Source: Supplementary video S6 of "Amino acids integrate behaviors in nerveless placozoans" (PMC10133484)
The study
The authors film Trichoplax adhaerens (Grell's H1 strain), a flat, millimetre-scale or smaller animal with no neurons or muscles that glides on ventral cilia, and test how ions, amino acids and ATP affect its locomotion and feeding.

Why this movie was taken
It belongs to the tests of calcium dependence. Whole living animals are first recorded in separate small drops of normal artificial seawater (10 mM CaCl2); six volumes of calcium-free seawater are then added, lowering calcium to about 1.5 mM (the caption says below 1.5 mM). There is no label or fluorescent marker: the dish sits on a wet black background lit by a thin layer of light from all sides, so animals, drop edges and debris can look bright. Single panel; 10X magnification, 600X time-lapse. Photos in this study were taken every 10 or 30 s; which applies here is not stated. About half the frames are duplicates. No printed clock or scale bar.

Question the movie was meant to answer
Does lowering external calcium affect the animals' movement or shape, and if so how and how soon?

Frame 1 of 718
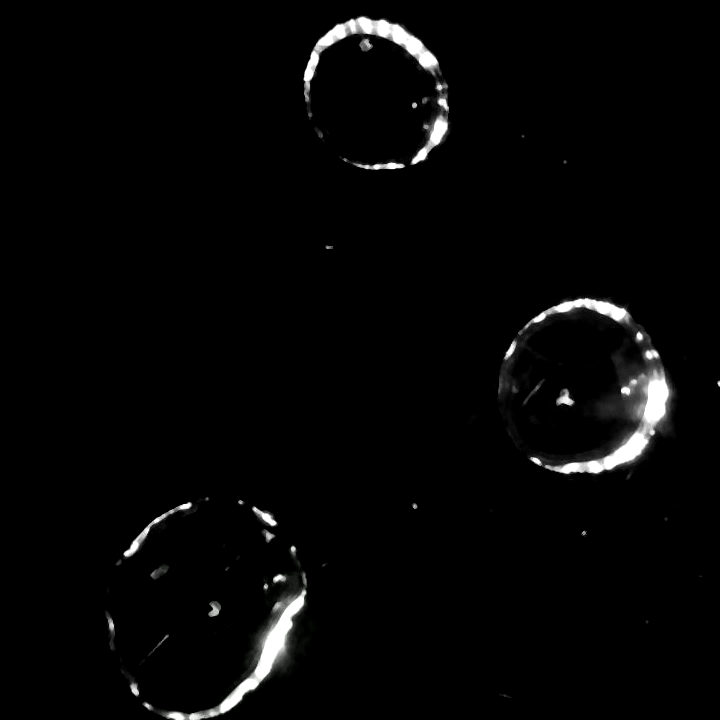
Each drop of normal seawater (10 mM calcium) holds at least one candidate *Trichoplax*, an animal with no nerves or muscles. Known anatomy is a thin upper epithelium, a layer of branching fiber cells, and a thick lower epithelium whose ciliated cells carry the animal over the substrate, among gland and lipophil cells that serve feeding and secretion. Without synapses, the animal must coordinate its cilia and shape through secreted peptides and small transmitters, mechanical coupling and probably calcium signals. External calcium could act at several points: entry through voltage-gated channels, ciliary beating, secretion, contraction of epithelial cells, and cadherin-type adhesion between cells. Lowering it to about 1.5 mM could therefore slow or redirect gliding, change body shape or loosen tissue; dilution also tests the animal's response to handling.

For now this is the baseline state. The bright rings are drop edges, and the small compact or lobed bodies inside are the likely animals: one near the rim of one drop, a three-lobed one in the second, and a notched one, perhaps with a fainter companion, in the third. Their irregular outlines fit the flexible, changeable margin of a living placozoan, but one still frame cannot show gliding or separate every animal from debris and reflections.

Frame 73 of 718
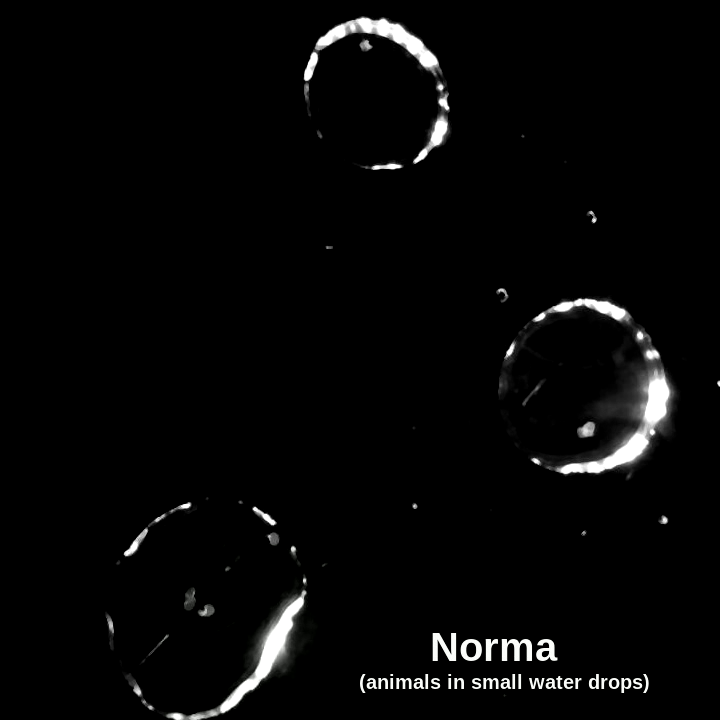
In normal calcium, the *Trichoplax* animals glide and reshape, which sets the baseline for the low-calcium test. The animal in the middle drop travels about twice its own width toward the rim by frame 41, then slows and creeps along the rim while its margin keeps changing; its three lobes give way to a more compact disc. Known ventral cilia probably drive the travel, while epithelial contraction and perhaps fiber cells reshape the body, so the two can vary separately.

The faint companion in the largest drop is an animal: it glides several of its own widths toward its notched neighbour, bending and elongating, then slows beside it. Attraction is possible, but chance encounter in a confined drop is not excluded. A third animal in that drop stretches against the rim early on, then draws back while a narrow strand still holds it there. The strand lets go by about frame 61 and the body rounds into a pale disc, so a lobe can form by local attachment and be taken back in normal calcium. The one in the top drop stays put with small outline changes, so activity varies between individuals. The hooked objects outside the drops appear abruptly and never move, so they are probably droplets.

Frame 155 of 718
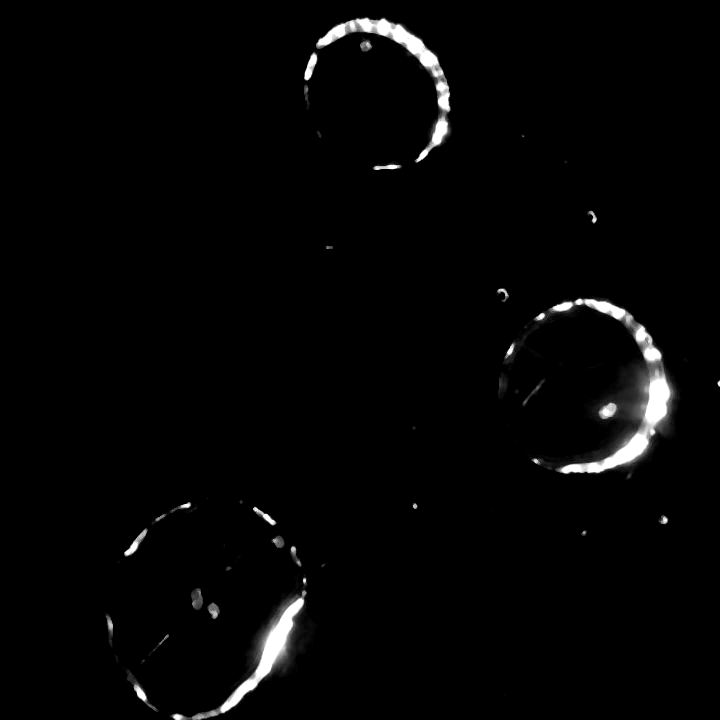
The animals are still in normal calcium, since the drop edges hold their places and no water has been added, and gliding resumes where it had stalled. The animal in the middle drop moves off again by more than its own width, now away from the nearest rim and across toward the side, slowing midway and speeding up near the end. Its margin narrows, bulges and ends two-lobed. Because its lobes came and went before, this is probably reversible contraction or folding rather than the start of fission. Stop-and-go travel with turns is therefore part of the baseline, so one pause after calcium falls would prove little.

In the largest drop, the two neighbours stay close, almost touching, then separate slightly, and both shift a similar short distance. The rim animal shifts roughly the same way, so slight water drift could contribute, although the neighbours also change shape. The animal in the top drop remains in place.

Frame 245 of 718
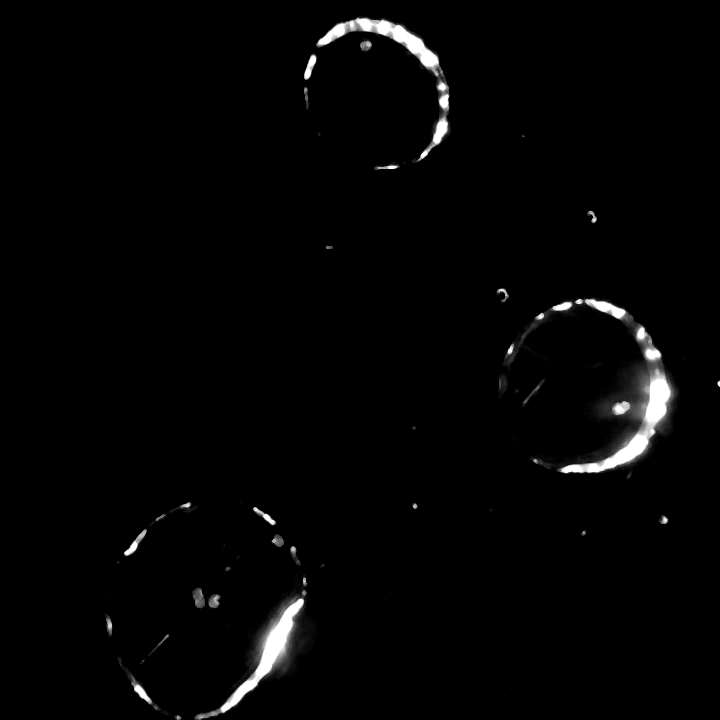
The animals are still in normal calcium, as the drops keep their outlines, and gliding goes on at a lower pace. The animal in the middle drop pauses briefly, then creeps steadily toward the side rim, covering less than its own width. It stays two-lobed while its long axis turns to line up with its path. The lobes remain joined, as expected for a folded or contracted margin, although slow fission cannot be excluded. Ventral cilia probably move and turn the whole body while its shape is held.

In the largest drop, the smaller notched neighbour glides up level with the elongated one, mostly early, nearly touches it, then lingers beside it with a slight gap. The elongated and rim animals barely move, so drift cannot easily explain this shift. Their continued closeness fits mutual attraction or a shared favourable patch, but chance remains possible with one pair. The animal in the top drop stays put, so low mobility already exists before calcium falls.

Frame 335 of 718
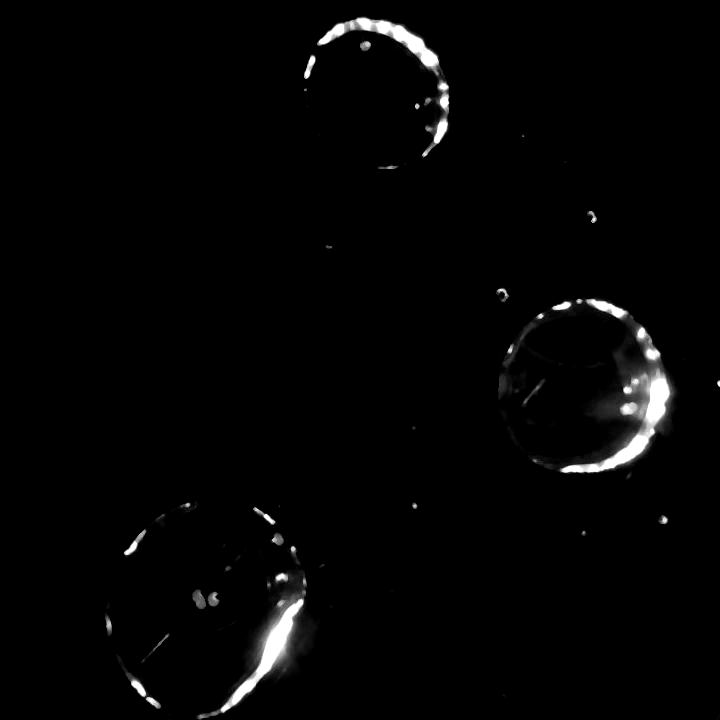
The animals remain in normal calcium, with the drop edges holding their places, and their activity falls to its lowest so far. The animal in the middle drop creeps toward the rim by about half its own width, slowing later on. It stays two-lobed with the lobes joined, so fission has not advanced. Such slow travel probably reflects weak or poorly aligned ciliary thrust, or cilia working against adhesion to the dish, but ciliary beating cannot be seen here.

In the largest drop, the paired animals stay side by side with only slight shifts and outline changes, and the rim animal and the one in the top drop hardly move. Prolonged closeness could therefore reflect shared inactivity as much as attraction.

The small bright spots that appear together on the same side of all three drops, then stay fixed, are probably reflections, not new animals or fragments. This quiet spell occurs before dilution, so slowing alone would not show a calcium effect.

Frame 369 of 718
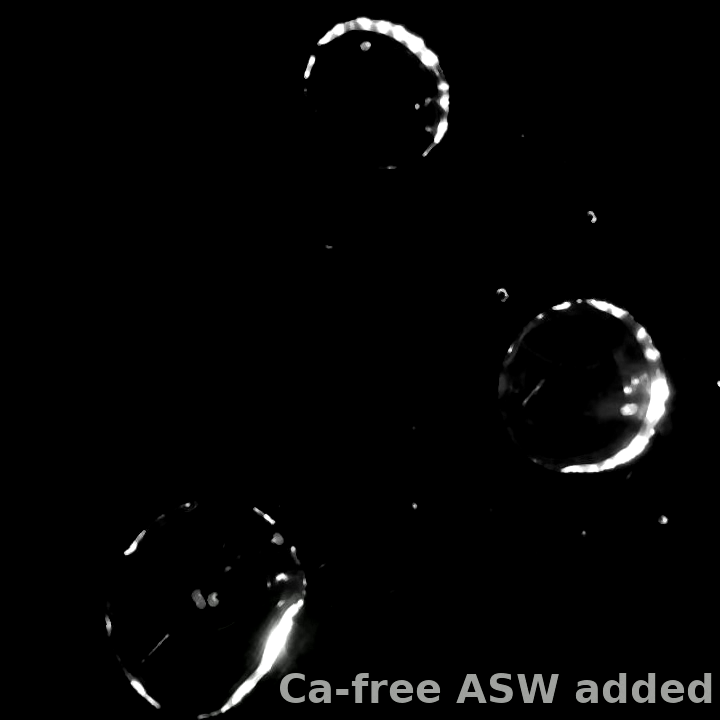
The animals stay almost still through what is probably the end of the baseline. The two-lobed animal in the middle drop barely shifts and keeps its lobes joined, the pair in the largest drop remain side by side, and the rim animal and the one in the top drop hold their places.

The caption announcing calcium-free seawater fades in at the end, yet every drop keeps its size and edge. Six added volumes should enlarge or merge the drops, so the animals are probably still in about 10 mM calcium, and their stillness cannot be a response to low calcium.

Once the water does arrive, calcium should fall about sevenfold, to roughly 1.4 mM. The same addition would also stir the water and dilute any peptides or transmitters the animals have secreted. An immediate displacement could therefore be flow, whereas sustained changes in gliding or shape would point more toward calcium, though without a control dilution they would not prove it.

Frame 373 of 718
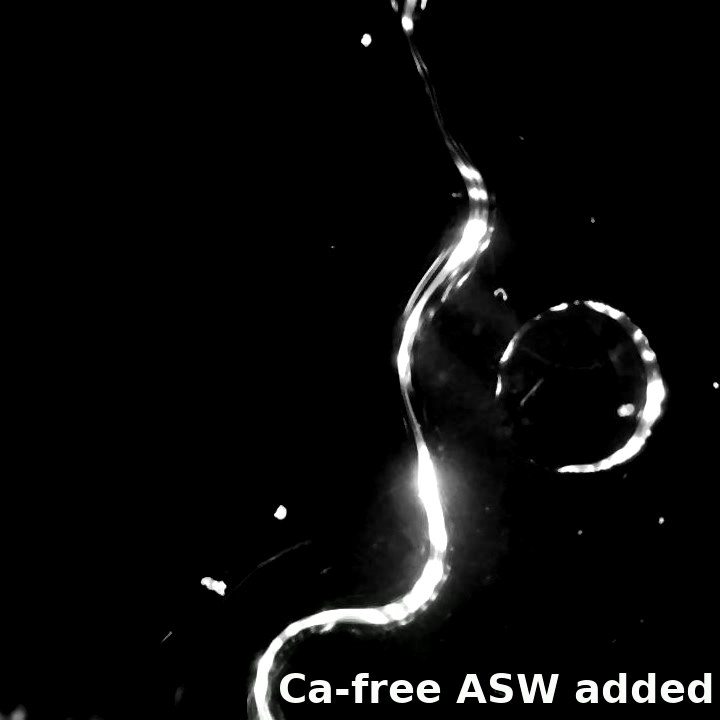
The animals in the top and largest drops are now in calcium-free seawater mixing with their own, while the middle one apparently is not. In a single step those two drops lose their edges and a broad new water boundary appears, but the middle drop keeps its rim. Its two-lobed animal, still in place, is therefore probably in about 10 mM calcium. Contrary to my earlier expectation that dilution would reach every drop, it may serve as a comparison, though not for flow or dilution.

The exposed animals all shift at that same step: the pair is pressed into one lumpy, more compact cluster, the rim animal moves by about twice its width, and the top one moves slightly. Flow probably carried them, since gliding was slow. The pair may also have contracted, through touch or calcium loss. All look brighter, perhaps from thickening, but the changed water surface could also do this. No fragments are evident, so adhesion has not visibly failed.

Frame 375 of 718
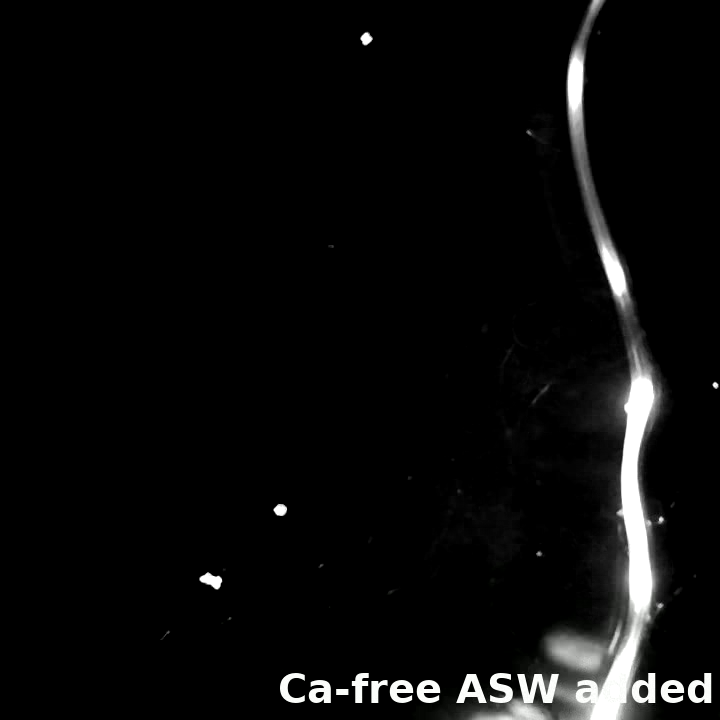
The animal in the middle drop is now probably meeting calcium-free seawater too: its drop has lost its rim and the water boundary has swept across to about where the animal sat. The animal itself is not clearly resolved; a small bump on the boundary at its last position is probably its edge, hidden by glare. My earlier idea that this drop could serve as an undiluted comparison therefore no longer holds, since its separation was only brief.

The other exposed animals keep their hold on the dish as the water spreads. The rim animal and the clustered pair shift only slightly, in a similar direction, while the top one stays put. The pair's outline becomes smoother and more compact, and the other two remain compact. Contraction is possible, but settling after the flow or the continuing change in lighting could also do this. No animal visibly breaks up. Addition and mixing may still be under way, so calcium may not yet be uniform.

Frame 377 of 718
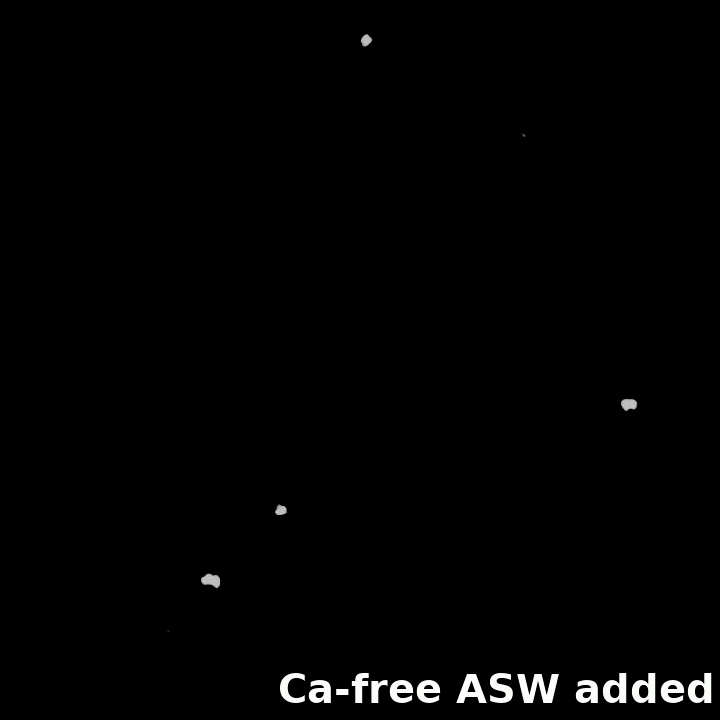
All the animals now appear to share one pool of low-calcium seawater: the water boundary has left the field and no drop edges remain, so calcium around them should approach 1.4 mM as mixing finishes. The middle animal is resolved again, close to the bump on the boundary, which supports that bump having been its edge. It is still one piece, compact and with a notch on one side, so the passing water front neither carried it off nor split its lobes.

The top animal, the rim animal and the clustered pair also hold their places, with only slight outline changes. The inflow had moved them a moment earlier, so they may have gripped again or may simply be resting in stiller water; firm attachment is not shown. In other work, *Trichoplax* in calcium-free seawater came off the dish more easily in a jet of water than animals in normal seawater (PMC5612019). No tissue visibly loosens. All look dimmer together now that the glare has gone, so the brightening I suggested might be thickening was more likely lighting. No calcium effect on movement is evident yet, since they were already nearly still.

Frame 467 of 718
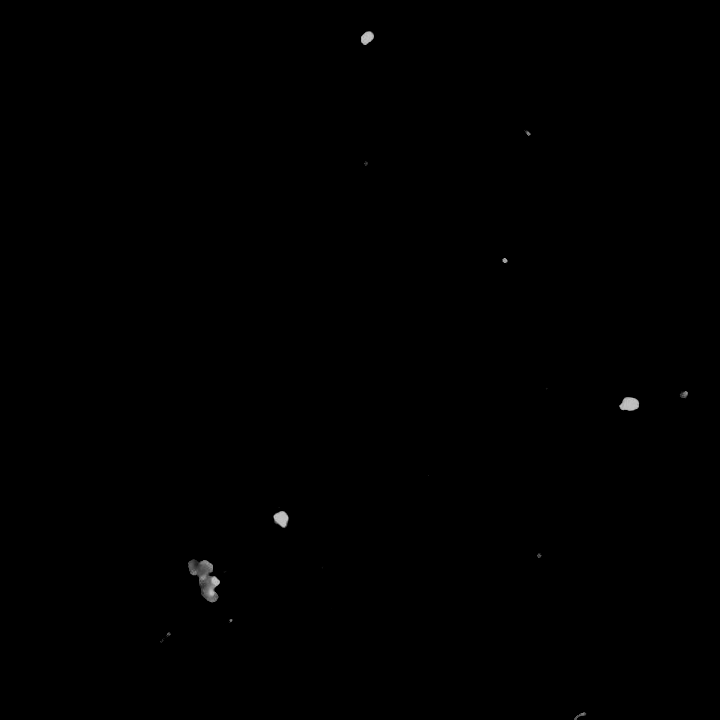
In low calcium, the animals stay where they are but most reshape faster than before, so the tissue is active while net gliding is nearly absent. The middle animal rocks, turns and remodels its outline in place: between successive photos the change is about 45% of its area, against 10–15% late in normal calcium. The top one also rocks in place, at roughly twice its earlier rate. The rim animal goes the other way: it shifts by about half its width early, spreads, then holds almost rigid.

The clustered pair draws out a tapered end, rounds up by mid-interval, then opens fairly quickly into a longer, four-lobed mass about three times its area at the start. Its dim patches suggest that the compacted bodies are relaxing and flattening, probably re-spreading. Loosened cell adhesion could look similar, but the mass stays continuous. The single animals also cover more area, though lighting may contribute.

In other work, *Trichoplax* in calcium-free seawater with a chelator kept its cilia beating and changed shape much as usual, but did not glide (PMC5612019), which fits what is seen here. The stillness began before dilution, though, so calcium is not yet shown to be its cause. Small bodies seen near the middle animal in single photos come and go too fast for gliding animals; they probably drift or swim, and nothing shows they came off it.

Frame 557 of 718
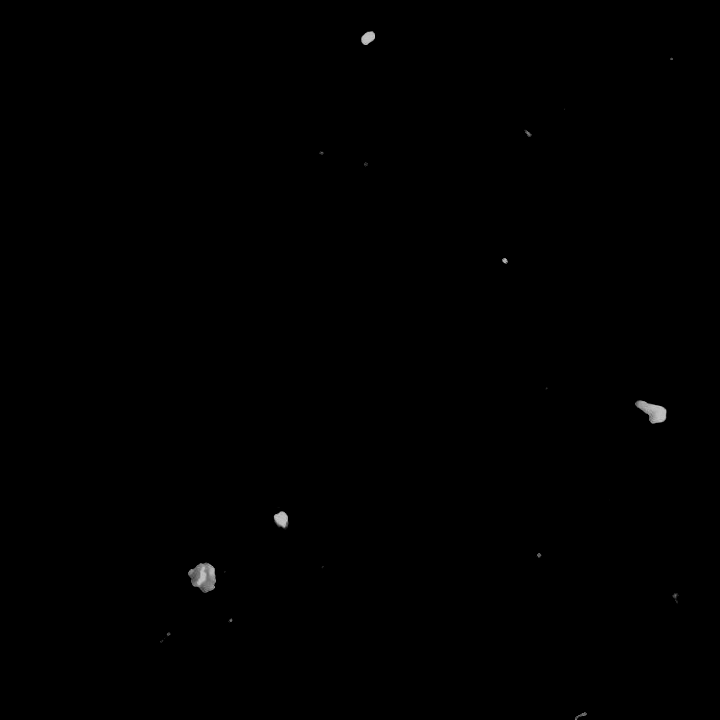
At about 1.4 mM calcium, the middle animal can still travel and deform strongly, so low calcium has not abolished movement. It alternates between rounded and drawn-out forms, shifts by a little more than its own width, and ends with a narrow lobe on its trailing side; the area it covers nearly doubles. The lobe probably forms because part of the margin stays attached or contracted while cilia pull the rest forward. It remains joined, so neither fission nor tissue loss is shown. Similar lobes in normal calcium make a specific calcium effect uncertain.

The clustered pair now shows that it is probably still two animals in contact. Near frame 517 it narrows to a thin neck between two bodies of similar size. They press together again by about 523, and the mass changes from many-lobed to broad and nearly round without travelling. The dim areas crossed by brighter bands then suggest thin, spread tissue with folds, or one body lying over the other. No fragments leave, which argues against gross dissociation through adhesion loss.

The top animal rocks in place and the rim animal keeps an almost fixed outline. Responses therefore differ between individuals in the same pool, as they did before dilution.

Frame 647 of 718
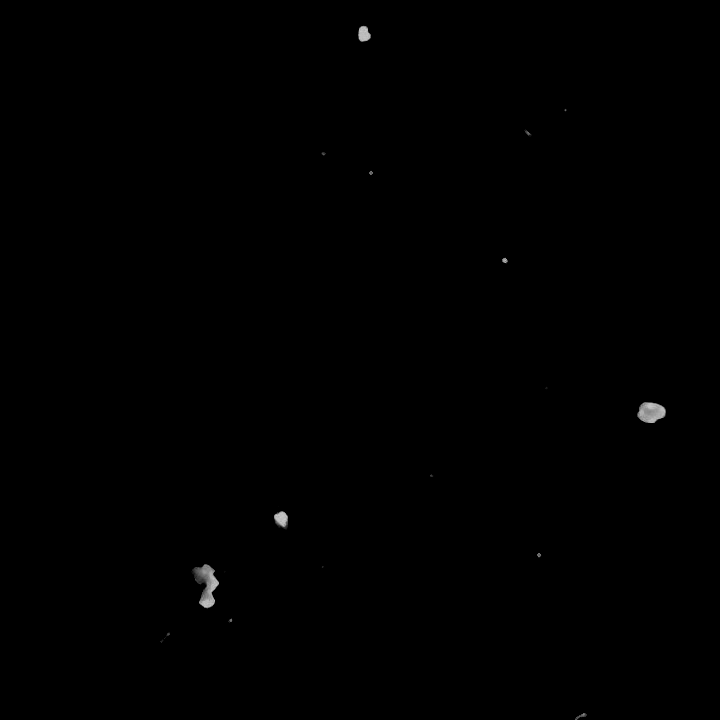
At about 1.4 mM calcium, the middle animal takes back the lobe it had drawn out, so the tissue is still elastic and under control. The lobe first thins and lengthens, then shortens and merges into the body, leaving a broad oval with a dimmer centre, probably a flattened disc. This argues against fission, and it covers almost no ground meanwhile, so reshaping continues without sustained gliding.

The clustered pair proves to be two separate bodies: near frame 641 they part completely, with a clear gap between a larger, dimmer one and a smaller, brighter one. These are probably the elongated and notched animals that came together before dilution. In the next photo they touch again at a narrow point, and they end joined by a narrow bridge. Before this the mass had cycled through rounded, elongated, angular and bent forms. The bridge is therefore probably a contact between two animals, not one sheet thinning, so it says little about adhesion within the tissue; their parting argues against fusion. Both bodies stay whole, and no fragments are seen leaving.

The top animal turns and gains a small notch. The rim animal keeps the same outline throughout, so low calcium does not produce one uniform response.

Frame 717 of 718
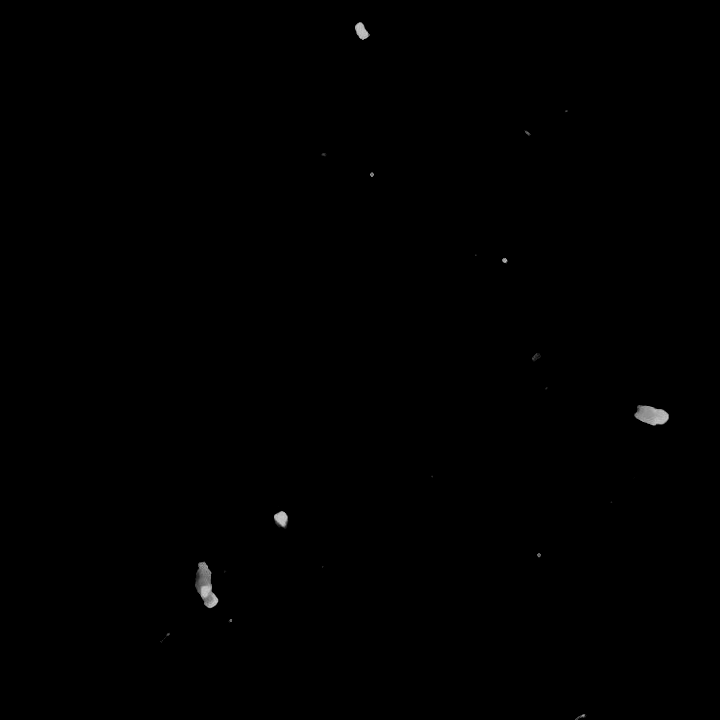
The two animals of the pair keep reshaping against each other without gliding away. The contact between them widens early, narrows again near frame 655, and later leaves a small hole between the bodies near frame 695. The combined outline becomes angular, then four-cornered, and finally draws out into a curved band. The bright patch across the band is probably where one body overlaps the other, or a fold. They separate only in part here and soon press together again, so contact is loose and repeatedly renewed; mutual attraction, or simply neither one gliding off, could keep them together.

The middle animal pushes out corners and withdraws them, then lengthens almost in place. The top animal elongates and tilts, while the rim animal stays unchanged. Small bodies that come and go are probably drifting or swimming, not shed tissue.

By the end, about 1.4 mM calcium still supports reshaping and visible tissue cohesion; cultured human epithelial cells form cadherin contacts in as little as 0.42 mM (PMC4895972). Sustained gliding has not returned. Since cilia of *Trichoplax* kept beating in calcium-free seawater while gliding failed and grip on the dish weakened (PMC5612019), poor traction or poorly aligned beating may be the reason. Gliding had faded before dilution, however, so calcium dependence remains unproven.

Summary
*Trichoplax* has no nerves or muscles. Known ventral cilia carry it over the dish, while contractile epithelium, perhaps with fiber cells, reshapes it. The two outputs varied separately here. In 10 mM calcium (frames 1–369), the middle animal glided in bouts with pauses and turns, and its lobes came and went. In the largest drop, one animal glided to another and they stayed close, while the top animal hardly moved. Activity faded by frames 335–369, before any dilution. Calcium-free water reached two drops by frame 373 and the third by about 375, and the drops had joined by 377. Its arrival displaced some animals and pressed the pair together. At about 1.4 mM calcium (frames 377–717), the animals stayed in the field and whole, and most reshaped faster but in place. The pair spread and became four-lobed by 467, narrowed to a thin neck near 517, and parted completely for one photo near 641 before touching again, so it was two animals in contact and not one fused mass. The middle animal moved about its own width by 557, extended a lobe and retracted it. The rim animal became almost rigid.

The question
The movie answers this partly. After dilution, shape change rises while travel stays small: the middle animal's outline changes by about 40–55% of its area between photos through most of the low-calcium period, against 10–15% late in the baseline, yet it ends only about 1.5 body widths away. The rise is present within the first 20 or so photos. The pair begins to spread near frame 415, about 20 photos after water arrived: roughly 3–4 minutes if photos were 10 s apart, or 10 minutes if 30 s. This fits other work, in which *Trichoplax* in calcium-free seawater kept beating its cilia and changing shape but did not glide (PMC5612019). Low calcium does not visibly break up tissue. The immediate shift at frame 373 was probably flow. The cause is not proved: gliding had slowed before dilution, and animals in an open dish of normal seawater (the control half of the magnesium movie) change outline by about 20–45% per photo, so the drops may simply have been a quiet baseline that dilution relieved. In that movie, however, most also travelled, which is what is lacking here. Responses differed between individuals. A control adding normal seawater, calcium restoration and an exact photo interval are needed.

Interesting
1. All the animals cover more area late in low calcium than before dilution; the middle one and the pair more than double. Reduced contractile tone may let the tissue flatten, but lighting, or relief from salt concentrated by evaporation, could contribute. In the magnesium movie, animals also shrank after solution was added and spread again later, so part may be recovery from handling, though there they did not clearly exceed their earlier size. Confidence is moderate for the enlargement and low for the cause. Test with constant-salinity perfusion, side-view thickness imaging and calcium restoration.

2. Two animals met in the largest drop, lingered, and after dilution kept touching, parting briefly and touching again. Other work reports that a pausing animal makes close neighbours pause through a secreted signal (PMC5612019) and that placozoans gather in groups on dense food (PMC8864292). Pausing in response to peptides fails without external calcium, so shared pausing is a weaker explanation if 1.4 mM is low enough to block it. Confidence is high that they did not fuse, low for attraction: there is one pair, and flow pressed them together. Test by labelling each animal differently and tracking many pairs against simulated chance encounters.

3. Tissue remained cohesive, and the middle animal's long lobe recovered. Adhesion may need less calcium than this, since cultured human epithelial cells form cadherin contacts in 0.42 mM (PMC4895972), and contraction may use internal stores. Confidence is high for recovery, low for mechanism. Test with graded EGTA, calcium-store blockers, a calcium indicator and junction imaging.

